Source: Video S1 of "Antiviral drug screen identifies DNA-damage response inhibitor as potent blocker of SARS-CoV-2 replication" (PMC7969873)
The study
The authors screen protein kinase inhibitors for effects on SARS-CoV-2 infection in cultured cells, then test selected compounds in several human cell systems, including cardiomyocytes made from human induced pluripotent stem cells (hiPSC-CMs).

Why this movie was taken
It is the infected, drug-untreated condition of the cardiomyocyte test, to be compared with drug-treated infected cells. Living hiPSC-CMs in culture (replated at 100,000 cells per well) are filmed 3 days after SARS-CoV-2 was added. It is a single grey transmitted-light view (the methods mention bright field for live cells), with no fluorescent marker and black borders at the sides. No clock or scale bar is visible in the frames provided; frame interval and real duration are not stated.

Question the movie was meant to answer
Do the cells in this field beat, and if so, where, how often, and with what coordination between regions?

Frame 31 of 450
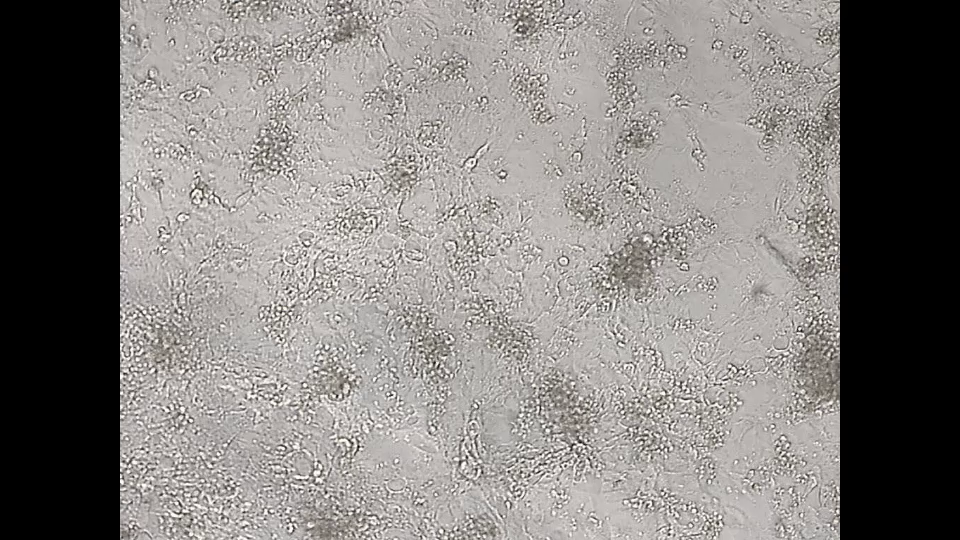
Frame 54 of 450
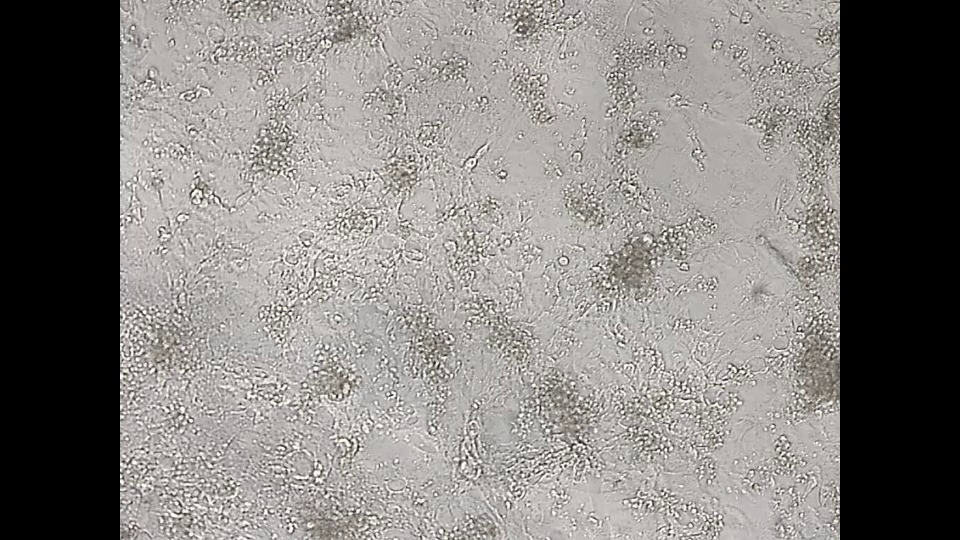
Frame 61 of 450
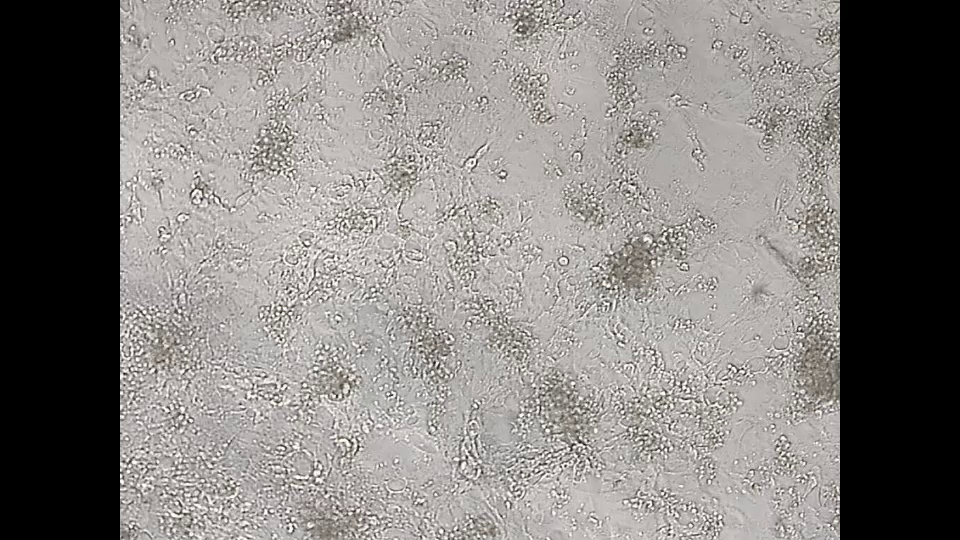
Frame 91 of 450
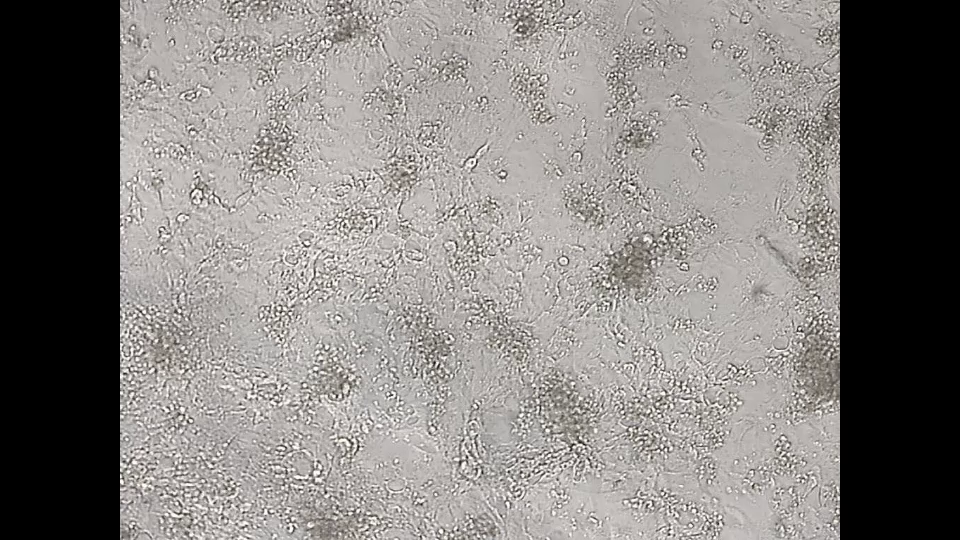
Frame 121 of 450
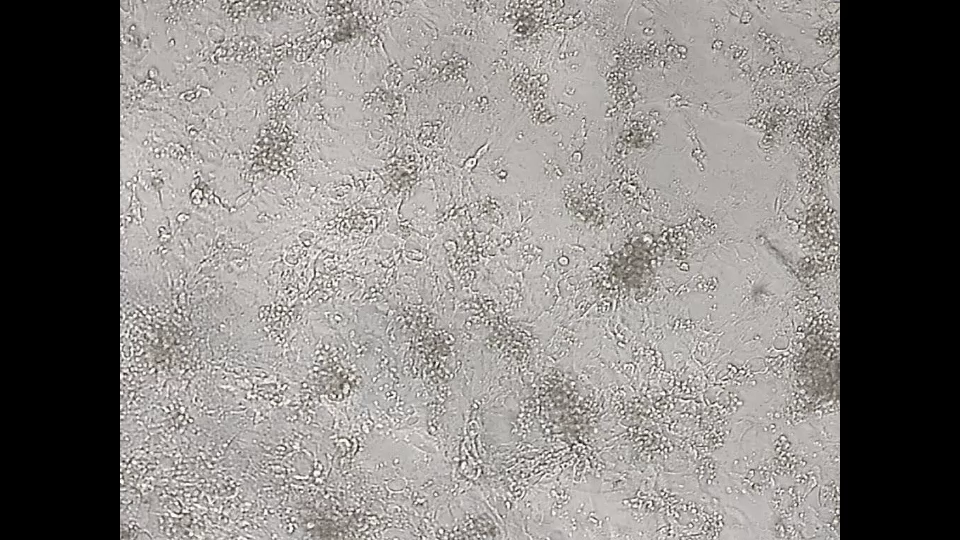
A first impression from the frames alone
The fast strip may be reset by every shared beat, giving about four twitches per slow cycle, and may not run on an independent clock. The notes call the strip an island with its own clock that neither drives the main network nor follows it. The recorded peak times suggest otherwise. After the shared peaks near 15, 98, 180, 262 and 345, the first strip twitch comes near 37, 118, 204, 283 and 371, which is 22, 20, 24, 21 and 26 frames later. The second comes 42, 44, 48, 44 and 50 frames later. The third, where recorded, comes 62, 65, 67 and 69 frames later. The strip also peaks near 97, together with the second shared beat. A free rhythm with this much jitter should drift across the 83-frame cycle, but this one stays in place. The last recorded twitch comes 14 to 17 frames before the next shared beat in three cycles (163 to 180, 329 to 345, 414 to 428), shorter than the usual 20 to 24. This pattern would arise if the sheet captures the strip early and restarts its clock. Known cardiac physiology allows such one-way coupling: a large sheet can drive a few cells that cannot drive it back. Reset by the beat is inference, and a chance period ratio near four remains possible.

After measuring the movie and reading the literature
Fast heart-cell patch: reset by beats is unproven
In one movie of SARS-CoV-2-infected heart cells, a small patch twitches about four times per beat of the surrounding sheet, but its timing slides later over five cycles, so a restart at a fixed delay after each beat is not supported, while weak or sliding coupling to the sheet remains possible.

What cannot be settled comes first. Whether the sheet influences the strip at all needs pacing, calcium imaging or a longer film; none is available, and this movie gives one strip, 21 twitches and five cycles.

The strip is real. Nine of nine peak times given by the reader match a shortening band near x 321, y 313, confirmed by an end-to-end gauge (r = 0.95). It twitches every 20.9 frames (SD 1.8) while most of the moving field contracts about every 82.7 frames.

The reader's account of the timing needs correction. A small twitch follows six of six shared beats, so the strip's rhythm continues through them; these small twitches are the least secure events. The 'early capture' compared the strip's twitch with the sheet's peak; the strip's own interval ending at the beat is short in only one of five cases. The strip also slides later against the beat, by 1.22 +/- 0.37 frames per cycle (p = 0.044, five cycle means). Locked sheet regions, the positive control, drift no more than 0.07.

A restart at a fixed delay therefore does badly. A steady clock fits better in six of six data variants (for example AICc 30 v 48), including those without twitches at the beats. Alignment is also not unusual for the strip's own shuffled intervals (p = 0.26-0.41).

My first reading went too far, however, in calling the reset unreal. A beat-locked rhythm with a steadily sliding delay fits better than the free clock in six of six variants (25 v 30 by peaks), and simulated free clocks match this in only 0.8-3.4% of runs, though this comparison was made after seeing the data. The strip also tends to follow small irregularities of the sheet, with permutation p = 0.07-0.11; an uneven time base could do the same, as 123 of 449 frame pairs are near-identical. The gap-latency slope expected of a free clock has the right sign but is not significant (p = 0.13, n = 5). Against clocks of random period, the alignment is borderline (p = 0.06-0.087).

I commit to a separate focus at 55%, weak coupling at 30%, and restart with a sliding delay at 10%. Of five other fast regions, one aligns with the beat at p = 0.04, uncorrected.

The berzosertib movie shows one rhythm and no fast island. The source already states 'non-synchronous twitching of a few clusters'; Figure 2A plots rate only. Phase resetting in hiPSC-CMs is established under controlled stimulation (PMC12900431). With no uninfected movie, a viral cause is untested.

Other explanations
Weak coupling to the sheet, electrical or mechanical, without full restart: about 30%. For: points (a), (b), (d), (e) above. Against: five cycles; post hoc; shared time base not excluded.

Full restart at each beat with a delay that lengthens each cycle: about 10%. For: (a) above. Against: needs an added unexplained drift; the strip's intervals run through the beat with no consistent break. Restart at a FIXED delay, the reader's version: about 3%, worse than the free clock in all six data variants.

Beat-coincident twitches are only passive sheet motion, so that the strip pauses at each beat: about 2%. For: small, in part lost on regression. Against: their delay slides from about 8 to 13 frames while sheet regions stay within about half a frame. The fixed-delay verdict does not depend on them.

Compression or duplicate frames: negligible as the cause of the strip rhythm (spatially confined, two tracking measures), but a possible source of the shared timing irregularity.

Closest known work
PMC12900431 (opened, passages) is nearest: phase response curves, N:M entrainment and modulated parasystole for hiPSC-CM spheroids. Same: how one beat shifts an hiPSC-CM oscillator. Differs: controlled optogenetic stimuli and direct measurement of the shift. Left as new: only an undecided spontaneous near-4:1 example in an infected sheet.

PMC7969873 (source, opened): same movie; non-synchronous clusters stated; no ratio or phase.

PMC8610601 (opened, passages): SARS-CoV-2 in beating hiPSC-CMs; no regional phase analysis in the passages read.

Search abstracts only, not opened: PMC5797104 (mechanically driven cardiomyocytes, entrained and bursting beating), PMC8313529 (mechanical communication between aggregates), PMC8697769 (infected hiPSC-CMs, Sigma-1 receptor).

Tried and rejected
ICA on local motion: no cleaner strip trace. Sheet regression at zero lag keeps 20 events, lagged regression 19; same ranking of fixed reset below free clock. Free clock plus position effect: AICc 38, no better than the plain free clock, 30. In-cycle interval versus a quarter cycle: 21.1 +/- 0.4 v 20.9, no difference.

Five other fast regions: (200,92) ratio 3.62, R 0.21, p 0.65; (780,450) 3.52, R 0.46, p 0.33; (820,250) 3.01, R 0.83, p 0.37; (600,318) 4.33 with missed events, R 0.37, p 0.50; (560,315) 4.2, R 0.69, p 0.04. So 1 of 5 aligns at p < 0.05 before correction for five tests. Gap-latency slopes were -0.20 +/- 0.39 at (560,315), which does not exclude reset there, and -0.39 to -1.10 in the other four. Only (820,250) was fitted with both models, nearly tied (AICc 38.2 free v 39.1-42.5 locked); its peaks may include sheet motion. Reset is therefore neither shown nor excluded in these regions.

